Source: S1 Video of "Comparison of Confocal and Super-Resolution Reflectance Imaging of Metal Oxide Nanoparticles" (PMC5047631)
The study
The authors image unlabelled metal oxide nanoparticles in cultured human cancer cells by the light they reflect, and compare confocal reflectance, super-resolution reflectance (structured illumination) and electron microscopy as ways to study how cells take up particles.

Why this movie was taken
It is the live-cell example of confocal reflectance combined with fluorescence. A549 human lung carcinoma cells were given cerium dioxide nanoparticles. Grey is reflected light, used to detect the particles without a label; cell components can also reflect some light weakly. Red is LysoTracker Red, which marks lysosomes; blue is DAPI, which marks the nucleus. The single panel overlays all three. Images are 1 min apart for about 20 min (21 frames), with no clock printed. Scale bar 5 µm. The paper does not say how long the particles had been on the cells at the first frame, or whether each frame is a single optical slice.

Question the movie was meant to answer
Where is the reflective signal relative to the lysosomes and the rest of the cell, and does either change in position or appearance over time?

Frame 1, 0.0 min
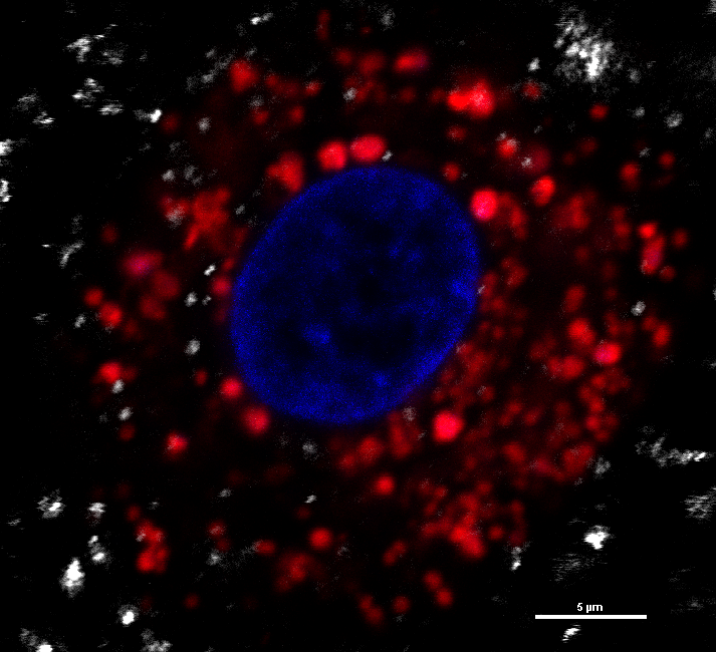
This is a living A549 cell, a lung epithelial cancer line, whose endolysosomal system may be handling cerium dioxide particles. In cells generally, agglomerated particles settle on the plasma membrane, are engulfed, and pass through endosomes to lysosomes, which proton pumps keep acidic. LysoTracker, a weak base, accumulates in such compartments, so it reports acidity as well as position. Motors carry lysosomes along microtubules, and ceria dissolves poorly, so internalised particles should persist as reflectors. The movie tests whether reflective material and lysosomes meet or move together over 20 min.

At the start, the cell holds a large acidic pool: many LysoTracker-positive bodies, up to about 1.5 µm across, surround the nucleus and crowd densely on one side. The intact, oval interphase nucleus excludes both them and obvious reflective material. The largest, brightest reflectors lie mostly beyond the lysosome-rich zone, probably as agglomerates outside the cell or at its margin, though no membrane marker shows the edge. Smaller, dimmer reflectors sit among the lysosomes and beside the nucleus. Most are separate from LysoTracker and only a few touch or overlap it. These may be particles in non-acidic vesicles, particles above or below the cell, or weakly reflecting organelles; one image cannot establish uptake.

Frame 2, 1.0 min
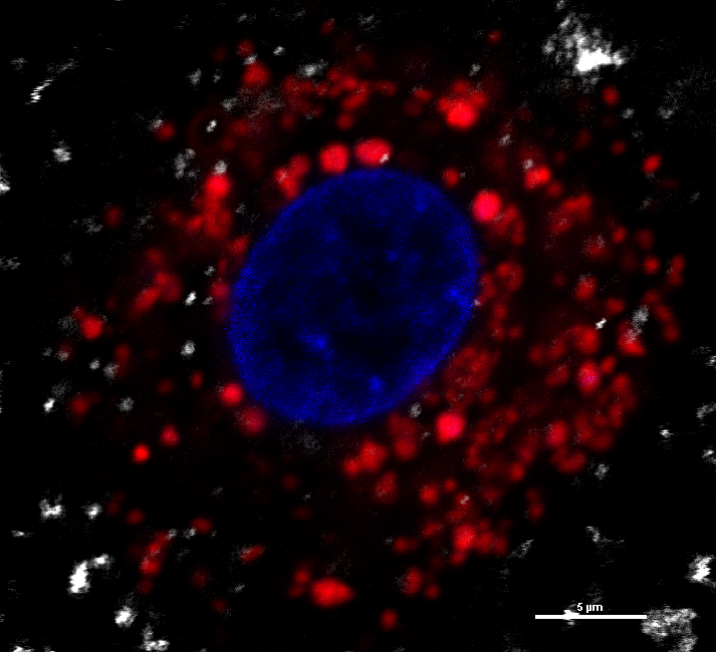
The cell is reshuffling its outer lysosomes within a minute while holding an inner set almost still. Several large LysoTracker-bright bodies against the nucleus keep their places, and so does the nucleus, so stage drift cannot explain the new arrangement farther out. There, most bodies can no longer be matched one to one. This probably reflects motor-driven runs along microtubules, plus movement in and out of focus; the inner bodies may be tethered or crowded. LysoTracker staining stays strong overall, so the acidic pool is maintained.

Reflectors also differ in mobility. A few small ones beside the nucleus barely move, consistent with particles or organelles held in the cytoplasm. Around the cell, some agglomerates persist with altered shapes while others appear or vanish, as loosely attached or suspended material might. Above the nucleus, a lysosome shifts about 0.25 µm and now overlaps a nearly stationary reflector. That is closer apposition, not yet evidence of delivery or fusion.

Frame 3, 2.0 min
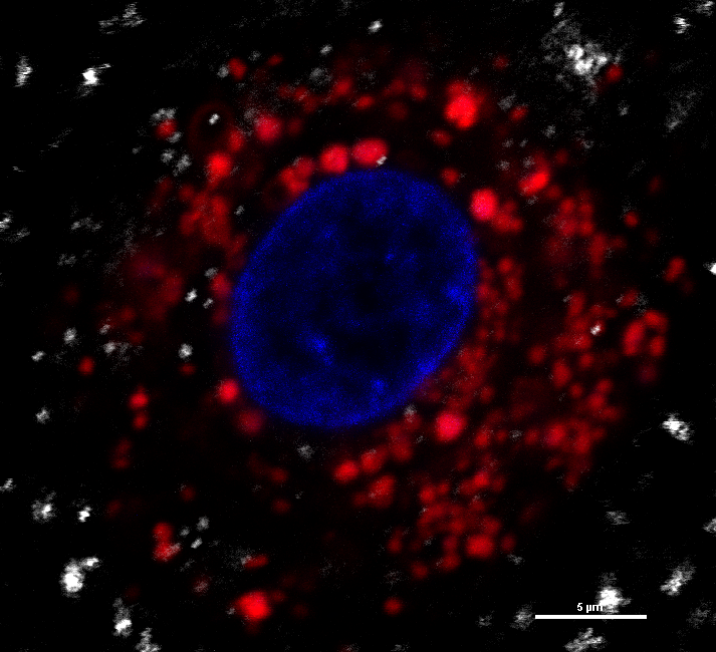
The cell continues to run its lysosomes as two populations: large bodies beside the nucleus stay within about 0.2 µm of their places, while most peripheral ones rearrange. One large peripheral lysosome disappears below the nucleus and a similar one appears about 3.4 µm away. If they are the same organelle, its average speed of roughly 0.06 µm/s would fit intermittent microtubule transport, but focus changes could also explain it.

The best candidate for internalised material is a small reflector inside a faint LysoTracker ring, about 2 µm across, up and to one side of the nucleus. The ring was already present at 1 min, and both remain, the reflector moving little. This may be a swollen, weakly acidic endolysosome holding a particle, though the reflector's identity is unproven.

Above the nucleus, the lysosome and its reflector stay in contact at the lysosome's edge, so their association persists without evident engulfment. Outside the lysosome-rich zone, agglomerates still turn over, as loosely held material would.

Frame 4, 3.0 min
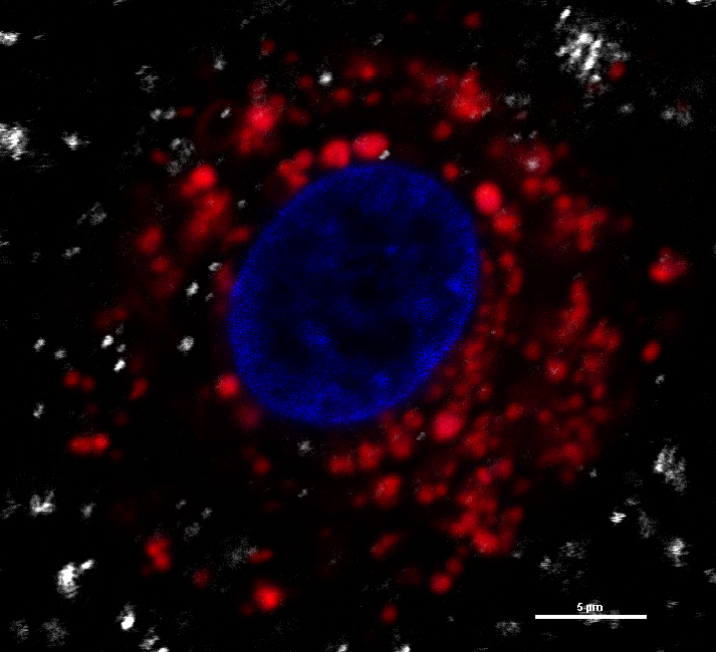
The cell keeps carrying the outer lysosomes about while its perinuclear set stays anchored. Near the margin beside the dense lysosome field, a curved group of LysoTracker-positive bodies breaks up or leaves focus, and single bodies now lie nearby. The large inner ones keep their order along the nuclear envelope, so they are probably tethered or crowded rather than being hauled along microtubules.

The ring-shaped compartment and its reflector have both shifted in roughly the same direction, the reflector by about 0.6 µm. That exceeds the 0.2-0.3 µm shift shared by the nucleus and many nearby structures, so it modestly strengthens the case that the reflector is enclosed, although it now lies closer to the rim. The lysosome-reflector pair above the nucleus also moves together, but only by about that shared shift, so this does not show physical attachment. A bright reflector among the peripheral lysosomes is gone, probably carried away or out of focus.

The lysosomes remain distinct, but total LysoTracker signal is already about 18% below its starting level, and anchored bodies that have barely moved are dimmer too. Bleaching or dye loss is the likeliest reason; a fall in acidity would look the same.

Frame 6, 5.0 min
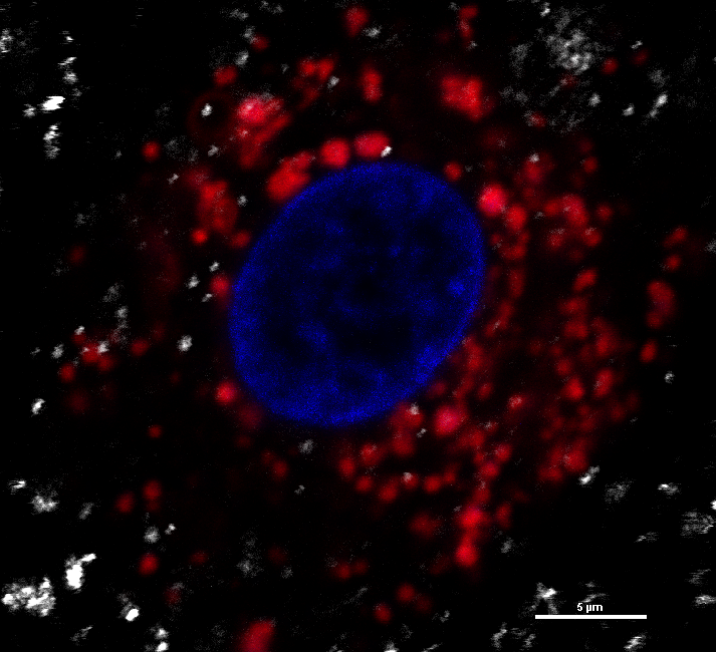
Beside the nucleus, the cell gains a large, brightly acidic compartment within two minutes. At 3 min a faint, weakly stained ring lay there against a cluster of smaller bright lysosomes; at 4 min it is dimly filled, and by 5 min a solid LysoTracker-bright body occupies its place, about five times brighter than before. Fusion of a neighbour with the ring would deliver dye and acid this way, but a bright body sliding over it or into focus is not excluded. Other anchored lysosomes dim slightly meanwhile, so a cell-wide gain in signal is not the cause.

The faint ring farther out and its reflector also keep together: between 3 and 5 min the ring shifts about 0.6 µm and the reflector somewhat farther, while the nucleus barely moves. This better supports enclosure, probably of a particle free to jiggle in a roomy lumen, though a section above or below could mislead us.

Above the nucleus, the reflector overlaps its lysosome more at 4 min but is back at the edge by 5, so it has not been engulfed. On the particle-rich side, several reflectors lie among or over a lysosome cluster, and one just below the nucleus still overlies a lysosome, as at 3 min; uptake, chance crossing and organelle reflection all remain possible.

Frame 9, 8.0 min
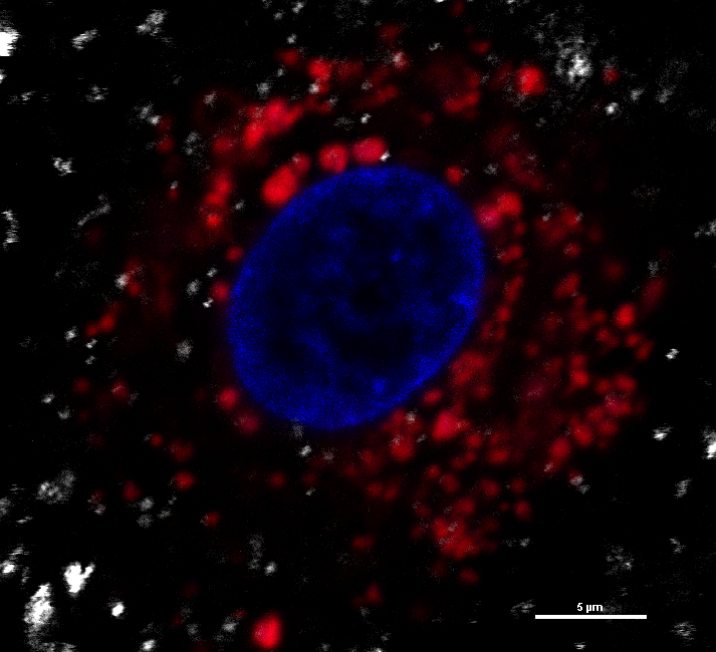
The cell keeps redistributing its peripheral lysosomes, but lysosome-reflector contacts prove selective and mostly brief. In the dense field, LysoTracker-positive bodies bunch toward the outer side by 7 min, then lie in a looser band near that edge at 8 min, probably through short motor-driven moves. A large lysosome far below the nucleus moves about 1.3 µm, then much of the way back, as bidirectional transport or drifting would.

On the particle-rich side, lysosomes and reflectors separate again, favouring chance crossing over capture there. The pairs above and just below the nucleus persist, though neither shows engulfment. At the lysosome field's outer edge, a long-lived reflector touches a lysosome at 8 min, a contact only.

The ring's reflector, well inside at 6 min, lies against its faint rim at 8, about 0.75 µm from the ring's centre. That fits a particle roaming a lumen up to its wall, or a chance overlap in depth.

Beside the nucleus, the newly bright compartment reaches its peak by 6-8 min, and a small lysosome that bulged from its nuclear side is no longer distinct at 7, as if absorbed, although hiding behind it would look the same. The small body on its other side was separate before the large one brightened, so their parting is not good evidence of fission. The rest of the acidic pool goes on dimming, to about 30% below its start.

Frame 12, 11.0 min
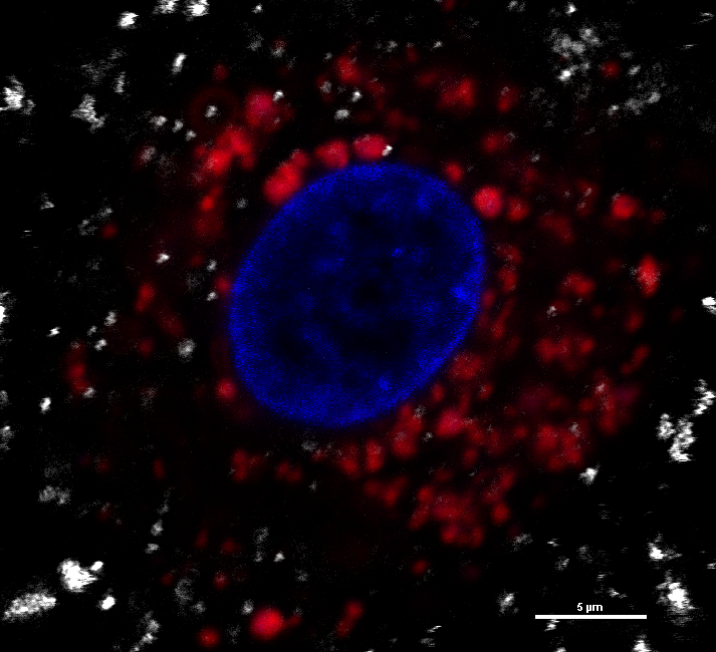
The cell keeps its reflector and ring-shaped compartment together despite a wider reshuffle. After touching the faint LysoTracker rim at 8 min, the reflector is inside again at 9 and within about 0.2 µm of the ring's centre at 10 and 11 min. A particle wandering inside a swollen, weakly stained endolysosome fits best, though a reflector above or below it remains possible.

In the dense field, the outer band of lysosomes breaks up by 9 min and bodies regroup into clumps by 11 min, probably through short microtubule-based moves. The reflector touching a lysosome at the field's edge stands apart by 10 min, so that contact led to no visible capture. Nearer the margin, another reflector lies beside an elongated lysosome at 9 min, touches it at 10 and appears to overlap it at 11; delivery and chance overlap both remain possible.

The pair above the nucleus stays in edge contact. Outside, large agglomerates appear and reshape within minutes, consistent with loose, drifting material.

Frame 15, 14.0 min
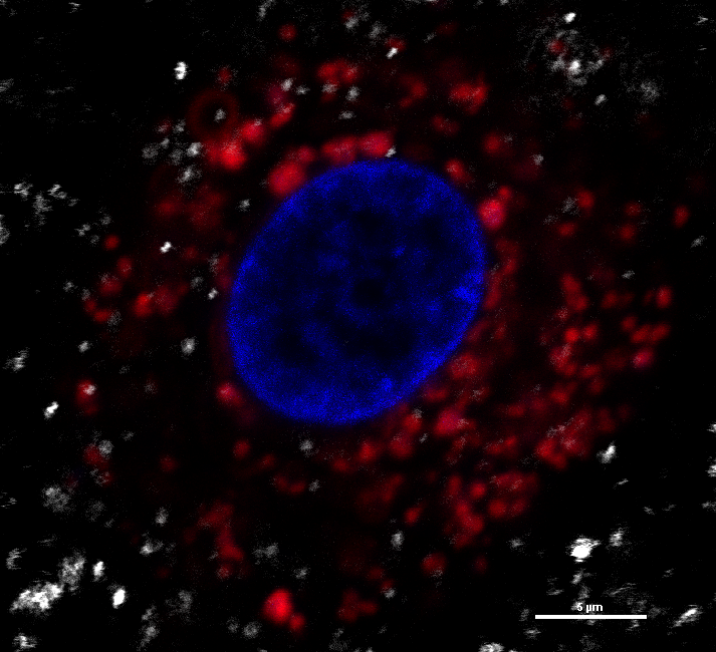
The cell brings a lysosome onto a reflector that hardly moves. Near the margin, level with the lower part of the nucleus and opposite the dense lysosome field, an elongated acidic body bordered this reflector at 11 min; a LysoTracker-positive body overlaps it from 12 to 14 min. This contact outlasts most earlier crossings and could be docking or fusion with a particle-bearing endosome, but chance alignment in depth is not excluded.

The ring's reflector stays inside, nearer one side at 13 min and the other at 14, strengthening the case for a particle moving in a roomy lumen. The stained rim is also clearer, through better focus or more dye.

Elsewhere, peripheral lysosomes keep redistributing: clumps in the dense field loosen into more separate bodies, some closer to the margin, probably by short microtubule-based runs. The elongated lysosome whose reflector overlap I noted at 11 min cannot be followed to 14. Above the nucleus, edge contact persists without engulfment.

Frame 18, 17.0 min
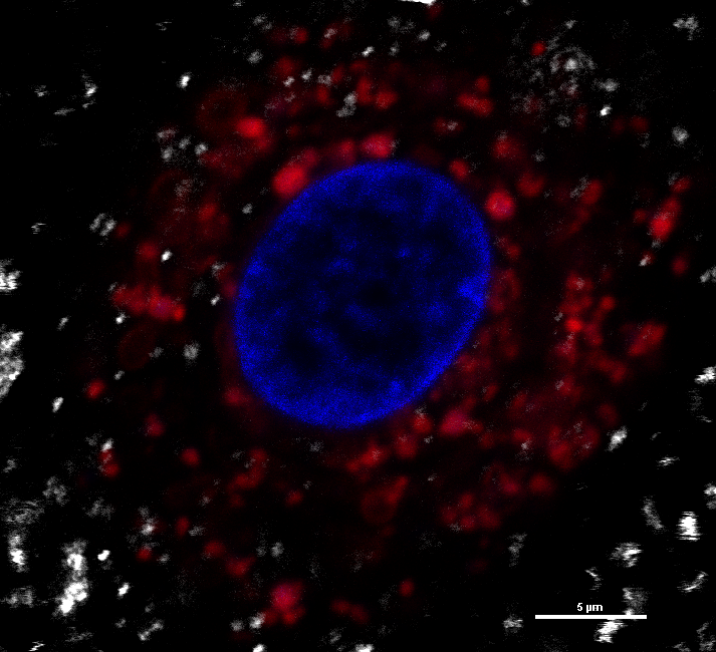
The cell keeps regrouping its outer lysosomes: near the margin beside the upper dense field, scattered LysoTracker-positive bodies gather from 15 min into a bright elongated cluster by 17, probably through convergent short runs. Clustering and fusion cannot be told apart here.

Large acidic compartments with faint rims now look more common. One below the nucleus becomes clear at 15 min, touching a rod-shaped lysosome, and its rim brightens to 17 while the anchored lysosomes go on fading; dye arriving from the rod or a shift in focus could do this. It holds no obvious reflector. Another, next to the original ring on the particle-rich side, has a reflector at or just inside its rim from 15 to 17 min. Ring shape alone is therefore no sign of particle cargo, and probably reflects swollen endolysosomes sectioned near their middle. The original ring keeps a dimming reflector until 16 min, but at 17 the rim is fainter and the reflector not evident. The reflector above the nucleus also fades, so a slight focus change is likelier than release.

The marginal overlap I thought might be docking is not maintained, favouring chance crossing. By contrast, one reflector at the dense field's outer edge stays within about 0.7 µm while neighbouring agglomerates turn over each minute, probably because it is adherent.

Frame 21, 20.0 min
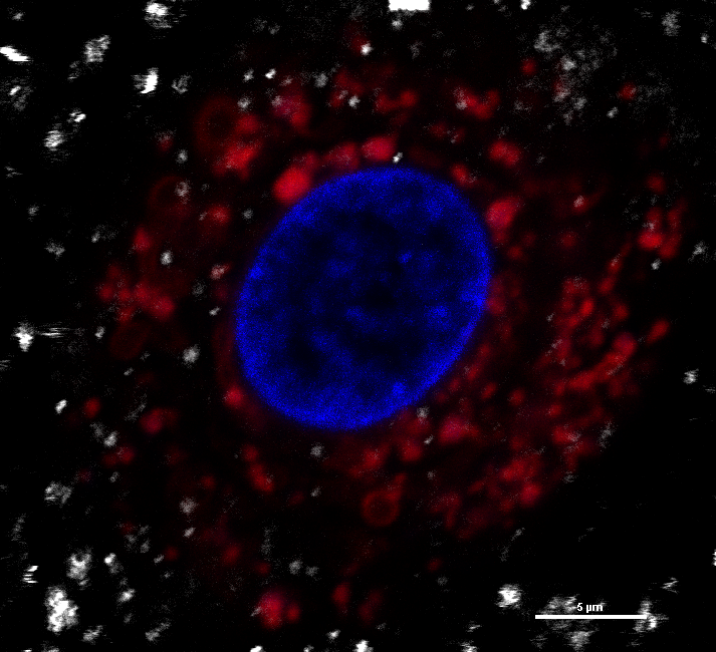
The cell ends the interval with its outer lysosomes regrouped again: in the dense field, the clumps of 17 min are partly strung into curved rows by 20 min. These probably follow microtubules, though tubular or touching lysosomes would look similar.

The reflector above the nucleus reappears at its lysosome's edge from 18 min, supporting a focus explanation over release, and stands just off that edge at 20. Ring-shaped compartments above and below the nucleus sharpen with apparently empty lumens; the lower one, still joined to its rod-shaped lysosome, has a rim about 1.5 times as bright as at 17 min. The ring on the particle-rich side still carries a reflector at or just inside its rim to 20 min. It is another candidate for internalised material, not proof.

Overall, most reflectors stay apart from LysoTracker. Several within the lysosome zone stay put while lysosomes move around them, and outer agglomerates still turn over each minute. The nucleus remains intact. Total LysoTracker signal changes little in these last minutes but is about a third below its 0 min level, while nuclear DAPI has grown brighter, so the loss is not general dimming; bleaching is probable, reduced acidity not excluded. Sustained delivery to lysosomes is not demonstrated.

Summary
This A549 cell keeps a large endolysosomal system around an intact interphase nucleus for 20 min. Its lysosomes behave as two populations. Several large LysoTracker-positive bodies along the nuclear envelope keep their order, probably because they are tethered or crowded. Peripheral ones rearrange within each minute: they band near the outer edge at 7-8 min, clump by 11, loosen by 14, cluster again by 17 and form curved rows by 20. Short motor-driven runs along microtubules probably explain much of this, although bodies entering and leaving focus add apparent turnover.

LysoTracker signal does not hold steady. It falls by about a third, mostly in the first 10 min, and anchored lysosomes dim by roughly 35-55% in place while DAPI brightens. Bleaching is the likeliest cause; LysoTracker Red bleaches readily in other live imaging [PMC7254985]. Dye loss or weaker acidification is not excluded. Against this trend, one faint ring beside the nucleus becomes a large bright body at 3-6 min, as fusion with a neighbour might cause.

Reflectors also differ. Most outer agglomerates reshape or vanish within minutes, as loosely held particles would, although two outer areas keep reflective material throughout; several small reflectors beside the nucleus stay in place. Most lysosome-reflector contacts are brief. The strongest candidate for internalised material is a reflector seen within or at the rim of a faint, roughly 2 µm ring from 1 to 16 min. It is missing at 17 and 20 min, most likely because focus changed.

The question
The movie answers partly. Position is fairly clear: the brightest reflectors lie mainly outside the lysosome-rich zone, smaller ones lie among the lysosomes, and none is obvious in the nucleus (0, 8, 20 min). Among the lysosomes, only about a quarter of reflectors overlap LysoTracker, fewer than the roughly 40% expected if each were displaced 1-2 µm at random, and this does not rise over time. Both signals change: peripheral lysosomes redistribute, LysoTracker fades and outer agglomerates turn over, while perinuclear lysosomes and some nearby reflectors stay put. A few associations last, notably the edge contact above the nucleus (1-19 min, fading near 17) and the ring with its reflector (2, 14 min). Sustained delivery to lysosomes is not shown. Without a membrane marker, known depth or a particle-free control, neither uptake nor particle identity can be established.

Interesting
Ring-shaped acidic compartments become more evident late, several with apparently empty lumens. The one below the nucleus, touching a rod-shaped lysosome, has a rim nearly twice as bright at 20 as at 15 min, and the perinuclear ring filled at 3-6 min. Swollen endolysosomes may be taking up contents from neighbours, but focus could mimic both. Lamellar bodies are another possibility, since A549 cells form multilamellar bodies in long culture [PMC5085087]; dye or light stress could contribute. Fast z-stacks with LAMP1 and ABCA3 markers, in cells with and without particles and at reduced illumination, would test this. A ratiometric pH probe would separate bleaching from lost acidity.

Two small reflectors, beside and just below the nucleus, remain for 20 min largely without LysoTracker. I am confident they persist but not what they are: particles in non-acidic vesicles, lipid droplets or other reflective organelles. Particle-free controls, lipid and early-endosome markers, and correlative electron microscopy with elemental analysis would discriminate.

Perinuclear lysosomes stay anchored while peripheral ones rearrange. In other cells the endoplasmic reticulum protein RNF26 organises just such a relatively immobile perinuclear cloud and mobile periphery [PMC4930482]. The difference here is clear, its cause a guess. Faster 3D tracking after nocodazole or RNF26 depletion would separate transport from tethering.

